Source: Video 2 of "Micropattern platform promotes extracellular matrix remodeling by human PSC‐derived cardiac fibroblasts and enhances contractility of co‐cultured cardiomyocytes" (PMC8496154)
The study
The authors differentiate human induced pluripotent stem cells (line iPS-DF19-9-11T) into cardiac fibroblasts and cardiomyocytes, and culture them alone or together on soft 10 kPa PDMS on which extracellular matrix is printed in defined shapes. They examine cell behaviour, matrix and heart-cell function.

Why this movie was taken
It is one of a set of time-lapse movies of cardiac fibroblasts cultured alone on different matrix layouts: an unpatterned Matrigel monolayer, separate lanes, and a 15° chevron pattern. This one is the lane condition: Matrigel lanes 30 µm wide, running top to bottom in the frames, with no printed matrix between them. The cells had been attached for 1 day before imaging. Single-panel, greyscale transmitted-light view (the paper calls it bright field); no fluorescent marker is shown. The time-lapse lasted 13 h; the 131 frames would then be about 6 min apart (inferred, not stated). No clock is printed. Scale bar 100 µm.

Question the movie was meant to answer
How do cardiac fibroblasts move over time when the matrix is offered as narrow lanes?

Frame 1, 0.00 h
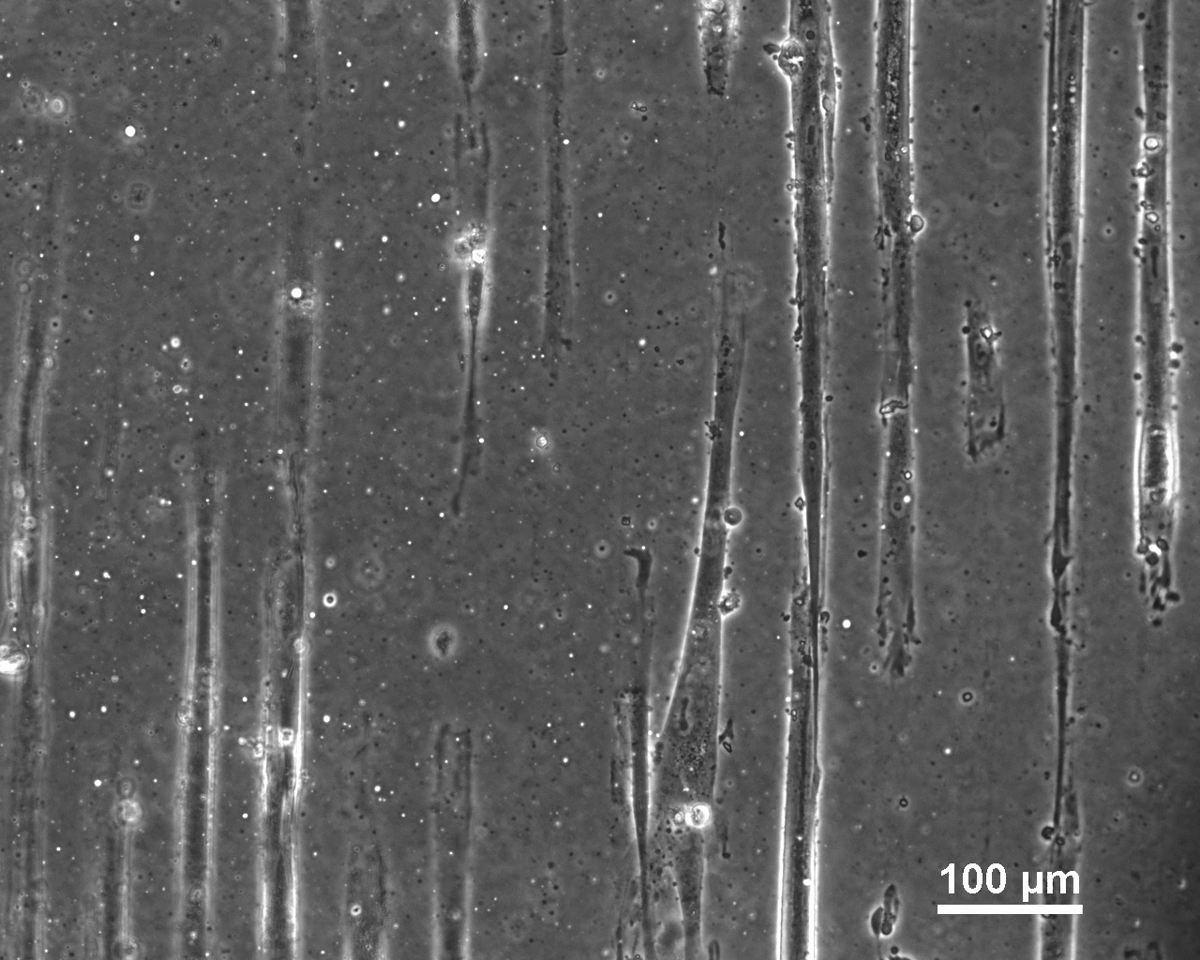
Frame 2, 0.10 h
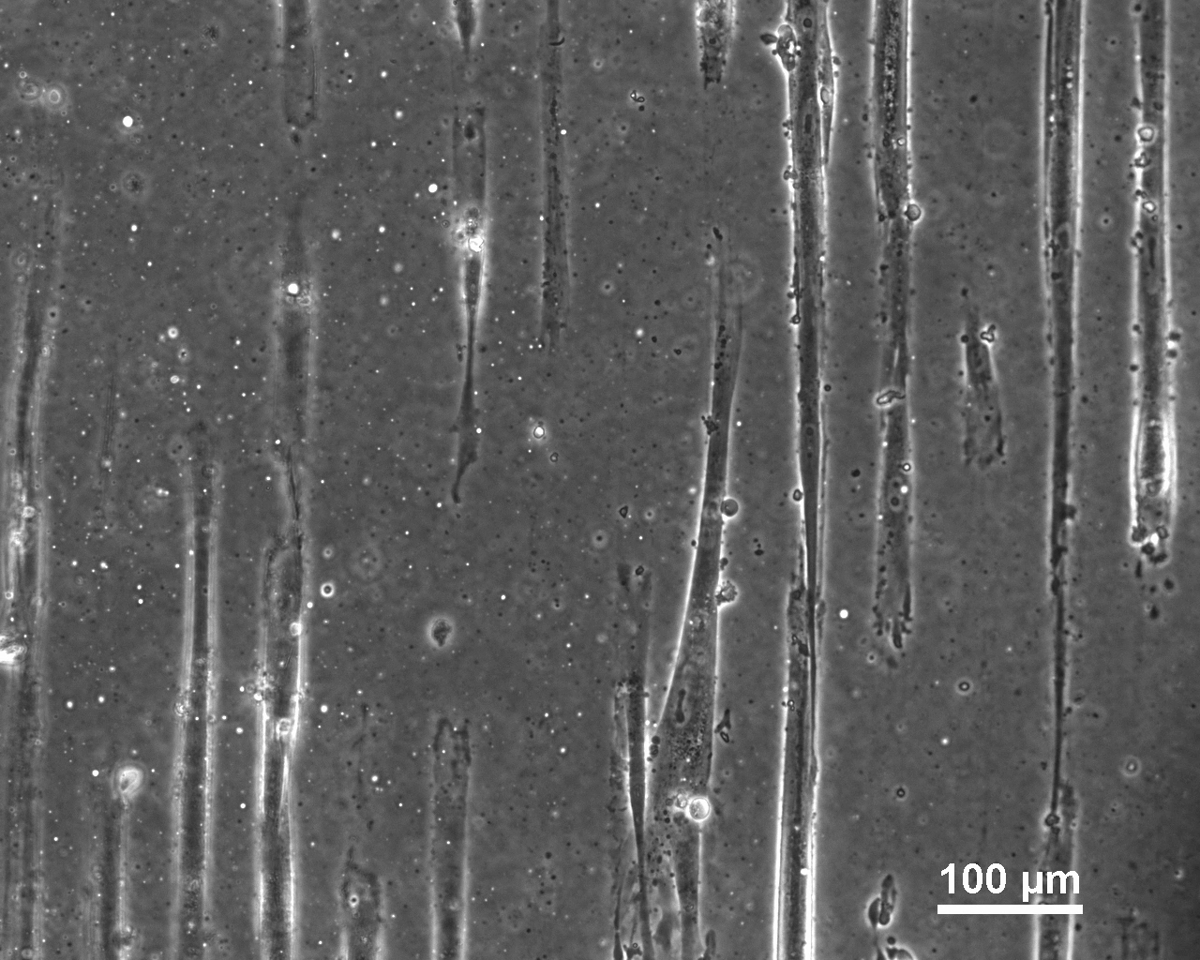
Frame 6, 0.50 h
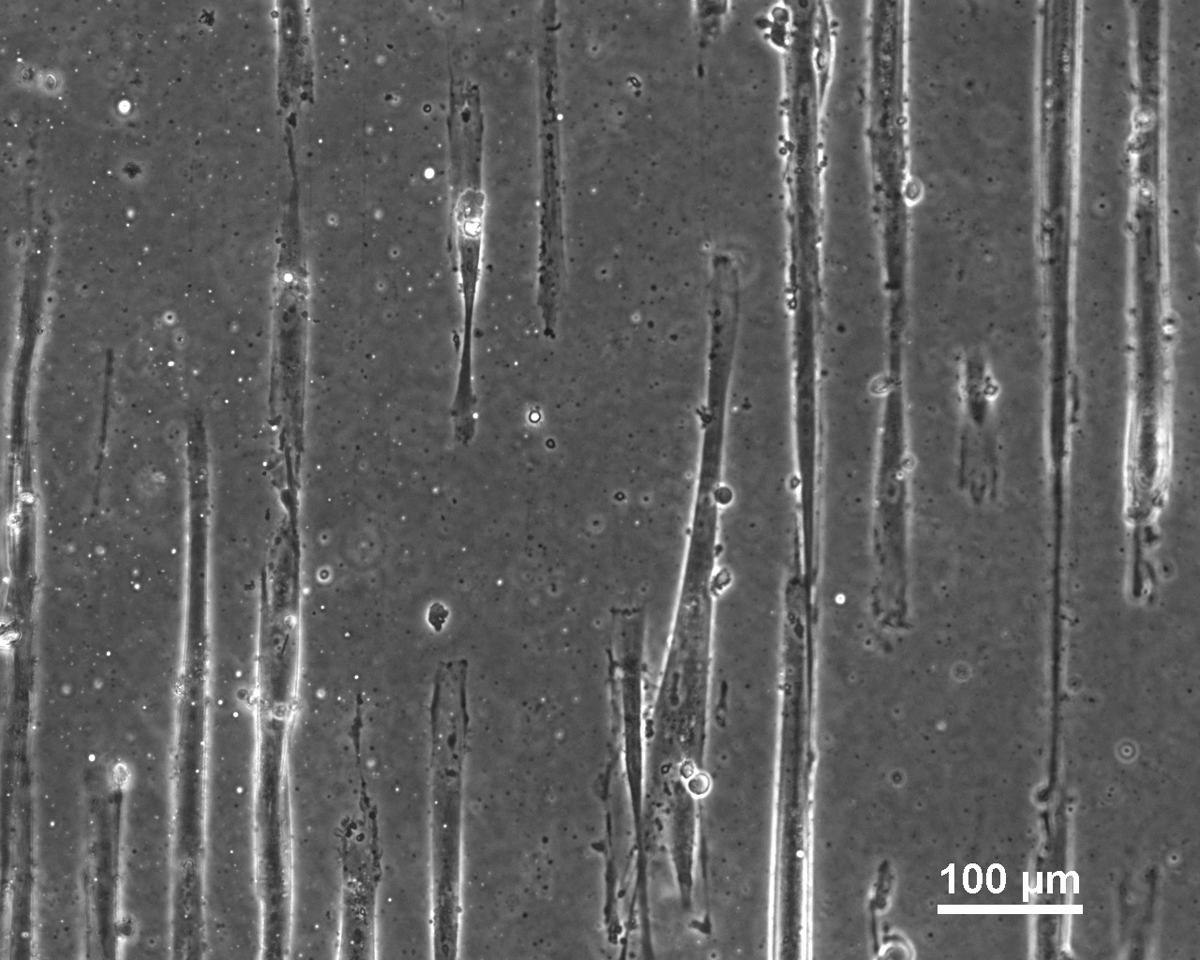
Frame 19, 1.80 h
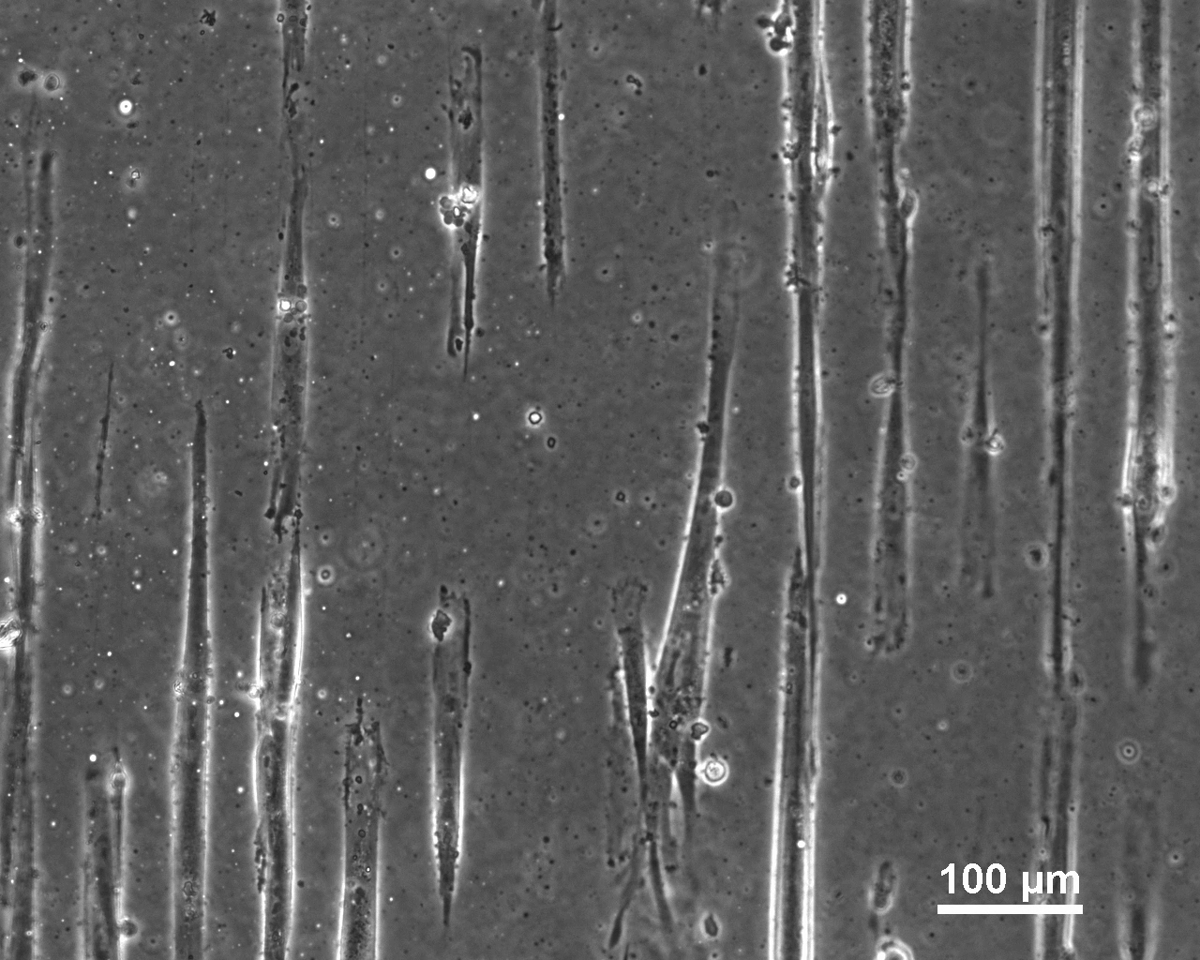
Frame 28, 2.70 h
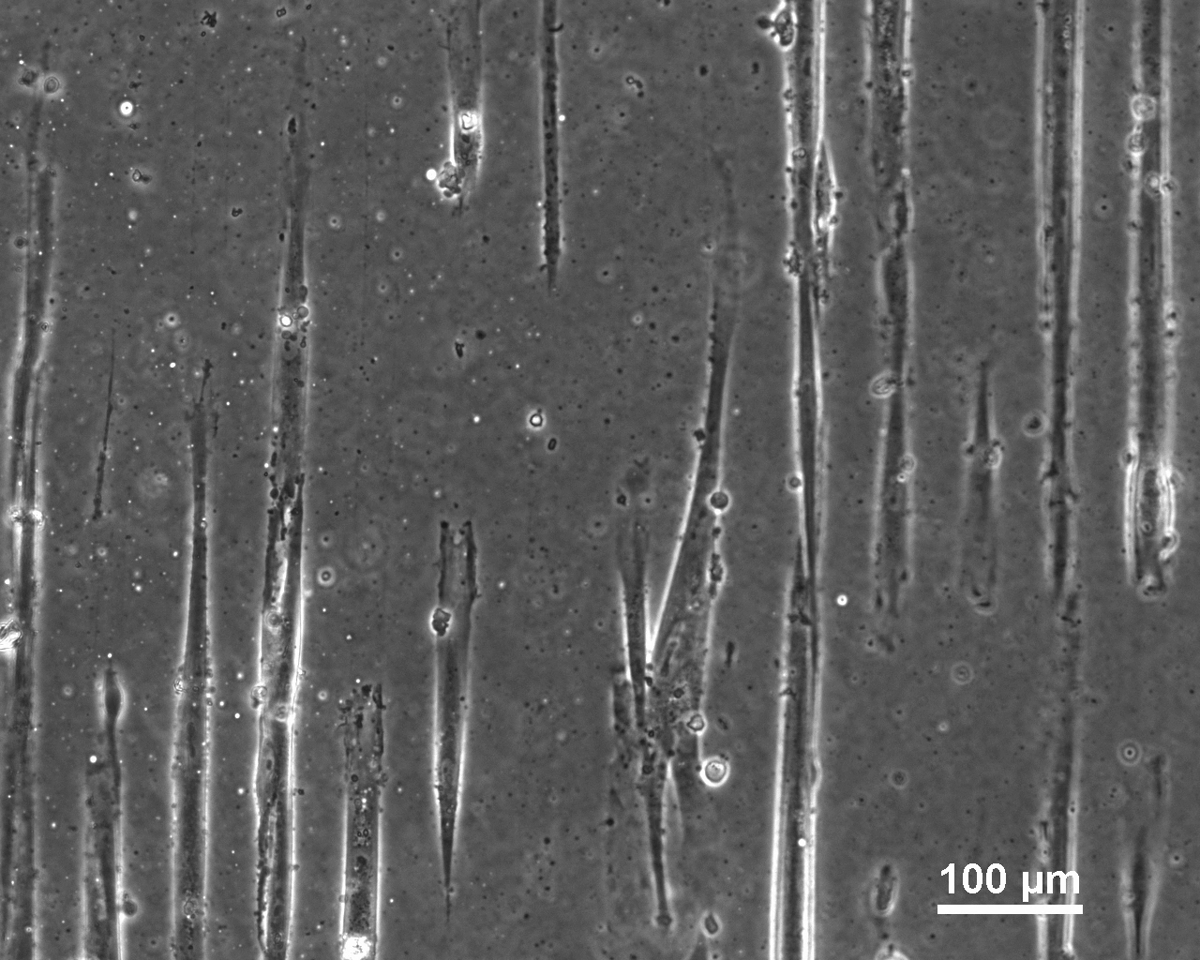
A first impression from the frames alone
A passive particle is displaced backward, then forward, then partly recoils as one cell passes, possibly an accidental traction probe. Seen: measured roughly on the contact sheets against the fixed ringed dot, the particle holds its position until the front arrives (0–1.1 h). It then shifts about 5 µm toward the oncoming cell (1.8–2.2 h), moves about 20–25 µm in the travel direction while the body and rear pass (2.6–7.0 h), and slips back about 5–7 µm between 7.4 and 8.1 h, bracketing the tail snap at 7.8–7.9 h. A net forward offset of roughly 10 µm remains. Established: a crawling cell pulls the substrate rearward under its front and forward under its rear. Inference: the sequence fits that traction pattern acting on soft PDMS or the Matrigel film, and the residual offset would mean plastic rearrangement of matrix. The forward shift is large for 10 kPa elastic strain, so the particle may instead be stuck to the cell surface, carried and then dropped. The clump higher in the lane seems to dip and return when the same front reaches it (about 9.6–12.2 h), but that reading is weaker. The notes treat this material as static debris.

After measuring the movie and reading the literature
Crawling heart fibroblast drags debris along its lane
In one filmed passage, a crawling heart fibroblast pulled a piece of debris about 6 µm back and then about 24 µm forward, leaving it off its starting place, while many nearby marks in the soft silicone moved only a few micrometres or less.

This is one particle and one cell passage. A fibroblast crawls up its lane past a piece of debris. The first reader, from thumbnails, saw the debris shift back, then forward, then partly recoil, and that is confirmed. With stage drift removed, the debris rests until the front touches it at about 1.1 h, moves 5.8 µm toward the cell by 2.0 h, travels 24 µm forward to +18 µm at 7.0 h, and settles near +12 µm by 8.7 h. Halo edges repeat the sequence but put the lasting offset anywhere from +5 to +13 µm, because the debris changes shape. The similar dip of a clump higher in the lane is not confirmed.

The proposed cause was traction, with a permanent rearrangement of matrix. The test it needs is the movement of the substrate itself. Directly under the debris that could not be measured. Elsewhere in the lane, 8 of 15 marks that could be followed cleanly moved back and then forward, against 5 of 57 off the lane and 8 of 105 farther away; seven of the 15 did not, and 28 further in-lane marks could not be followed. The best single mark moved 4.3 µm back and 3.0 µm forward by two methods. Of seven in-lane marks with a clean earlier reading, six returned within 0.35 µm and one kept a 1.0 µm shift. So a modest, largely reversible pull on the silicone is supported; it is the established pattern of a crawling cell.

The debris travels several times farther than any trusted mark, does not return, and changes from a compact dark body to a bright cluster. Its recoil starts 0.6 h before the tail leaves. I infer, at about 70%, that loosely attached debris was dragged with slip. The printed Matrigel is unlabelled here, and supplementary stains show that the coat can have gaps, so a sheared film carrying the debris stays possible at 15–20%.

The full sequence was not found in the two other movies opened, which were not searched exhaustively. One of them shows debris swept up by a cell.

The paper does not report this in the text read, Figures 1 and 3, or Figures S1–S4. Bead displacement by fibroblasts on PDMS (PMC13192779) and clearing of weakly attached beads by moving cells (PMC2195451) are known. What is left is one timed path and a note that this unlabelled movie carries some substrate-motion signal.

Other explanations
(1) Printed Matrigel film permanently sheared with the particle anchored in it (the first reader's plastic residual). About 20%. For: the film is unlabelled and marks may lie beneath it; Figures S1 and S3 show a laminin coat with gaps and lines, so it can be broken; one in-lane mark kept 1.0 µm. Against: 6 of 7 marks returned, and the particle changed shape. (2) Purely elastic silicone movement of the particle. About 3%. For: same order of phases. Against: several-fold larger and does not return. It may supply part of the backward step and recoil. (3) Simple carriage on the cell surface. About 5%. For: a backward phase at the front and lobes gained at the cell edge. Against: it moves at most about 11 µm/h while the cell passes at roughly 50 µm/h. (4) Drift, focus or shape change. About 2%. Drift is rejected by off-lane dots; shape change alters sizes by up to 8 µm but not the sequence.

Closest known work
PMC13192779 (opened, passages), nearest: fibroblasts migrating on about 20 kPa PDMS displace attached fluorescent beads, used for traction, with the last frame as reference. Same: marks on soft PDMS move under migrating fibroblasts. Different: deliberate beads, no loose debris, no printed lanes. PMC2195451 (opened, passages): phagokinetic tracks; moving cells clear weakly attached beads and not firmly attached ones. Same: loose particles are dislodged. Different: no back, forward and partial-return path. PMC5299216 (opened, passages): a bead on a 3T3 lamellipodium moves rearward with actin flow, 87.5 nm/s in one example (about 315 µm/h). Different: about forty times faster than our backward phase. PMC10799850 (abstract only): label-free traction microscopy. What is left as new: one timed path of loose debris under a cardiac fibroblast on a printed lane, and readable unlabelled substrate motion in this movie.

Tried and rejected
Measurements against or unusable: 28 of 43 in-lane marks failed the tracking filter and 7 of 15 that passed lack the back-then-forward order. Marks (464,584), in the lane, and (411,635), off it, barely moved; different depths are possible but untested. Marks below y about 640 were already under or close to the cell at frame 8 and read -0.5 to -0.9 µm relative to their end, so they cannot show full return. In the before/after map most readable patches read zero to one pixel, several read ±0.7 µm, one in-lane patch (475,480 region) read -6.2 µm at correlation 0.65 and is probably a mismatch with a departing cell tail, patches around the particle read +4 to +13 µm, and several in-lane patches below it were unreadable. The sequential tracker failed as a null on weak static dots, jumping to passing cells or wandering; fixed templates replaced it. The speck (460,571) switched features and is not used. The first map returned nothing. The chevron map has raised values (median 2.0 µm), perhaps residual drift, and is not used. The clump is rejected as a replicate. No force computed.

